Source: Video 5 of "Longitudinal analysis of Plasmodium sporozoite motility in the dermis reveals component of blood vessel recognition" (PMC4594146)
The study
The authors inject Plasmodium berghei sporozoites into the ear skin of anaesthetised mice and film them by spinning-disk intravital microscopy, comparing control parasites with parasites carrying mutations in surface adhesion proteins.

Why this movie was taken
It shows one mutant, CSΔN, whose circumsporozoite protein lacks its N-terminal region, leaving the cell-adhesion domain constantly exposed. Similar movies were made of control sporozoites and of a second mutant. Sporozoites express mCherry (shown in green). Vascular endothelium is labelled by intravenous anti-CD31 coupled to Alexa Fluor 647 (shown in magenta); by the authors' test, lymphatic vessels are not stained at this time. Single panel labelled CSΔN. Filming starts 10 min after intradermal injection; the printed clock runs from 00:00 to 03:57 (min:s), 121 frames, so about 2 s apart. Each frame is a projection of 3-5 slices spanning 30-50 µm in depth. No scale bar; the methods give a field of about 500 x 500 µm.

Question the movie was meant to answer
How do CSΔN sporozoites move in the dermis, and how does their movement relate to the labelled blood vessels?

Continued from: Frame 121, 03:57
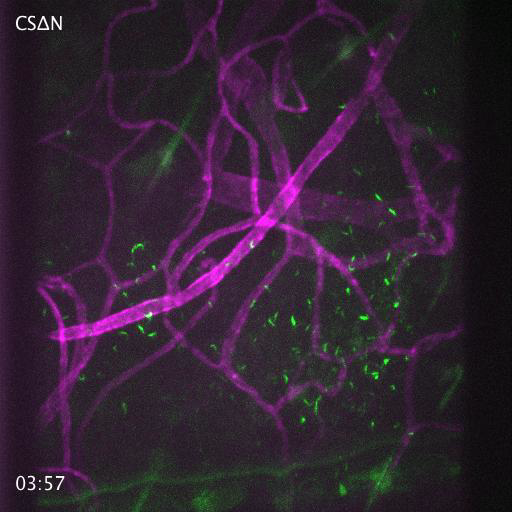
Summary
CSΔN sporozoites move by gliding, probably through the actin-myosin motor pulling surface adhesins rearward, in phases of holding, pivoting and release. From 00:00 they lie scattered through the dermis, densest among capillary branches, and by 00:05 some are moving independently in a static vessel network. Typical bursts reach 1-3 µm/s (assuming a 500 µm field), separated by stalls and sharp turns. Parasites repeatedly crossed vessels and came out intact (00:12-00:15, 00:59-01:05, 02:02-02:16, 03:04-03:35) or turned away at their edges (00:25-00:35). One cell crossed a branch from 00:55, slowed as it neared the trunk, followed its wall (01:46-01:56), folded over it at 02:02, made a full turn there around 02:42-03:04, and then lay still to 03:57. A second lay along the lower trunk's wall from 02:24 to the end, and a third curled over the trunk from 03:51. Tight circling occurred throughout: one arc beyond the fine branch made about ten turns in place, and another turned on that branch until 02:06. Arrest could be reversible, as in the cluster rod that resumed at 01:15-01:33, but several rods held position throughout. Exposed adhesion domains therefore allow gliding and detachment, while some cells stay associated with endothelium for long periods.

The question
This movie answers partly. How the parasites move is clear: CSΔN sporozoites glide on curved, interrupted paths, pause, reverse and circle, while a subset stays put. Their relation to vessels is less certain. Parasites pass over or under vessels, turn away at their edges (00:25-00:35), follow walls (01:46-01:56, 02:44-03:04) and linger for up to nearly two minutes (02:02-03:57). No entry is demonstrated: projection hides contact, and cells that fade may have changed depth. Slowing near vessels is not in itself a mutant trait, since wild-type P. berghei also switch to slow, local movement at vessels before entering (PMC10205706), and a wild-type cell marked as invading in this study's control movie lingered and turned over its vessel first. Wild-type cells in the control movie with labelled vessels averaged faster than these, but in the study's wild-type/CSΔN overlay the two moved at similar rates, so single movies cannot settle whether arrest is abnormal.

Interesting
1. The central trunk's parasite turns in place and then, from about 03:06, stops turning altogether. Active circling giving way to arrest could mean firmer adhesion, a paused motor or slow invasion. The switch is clear; its cause is not. Faster full-depth stacks with a lumen tracer would separate outside, wall and lumen.

2. One parasite circles the same spot beyond the fine branch for the whole movie, about once every 24 s, and a second, having crossed the trunk and paused at the branch, joins it by 03:55. A matrix pocket or adhesive patch may hold the first and guide the second. The circling and arrival are clear; attraction is a guess, since chance meeting fits too. Collagen imaging and counts of such meetings in control and mutant cells would test this.

3. The isolated cell glides for minutes with little net progress toward vessels, reversing often. Without local vessel cues, curvature may keep it searching a small area. I am moderately confident, as tracking relies on its isolation. Three-dimensional tracks of many cells at different vessel distances, compared with a curvature-only model, would test this.

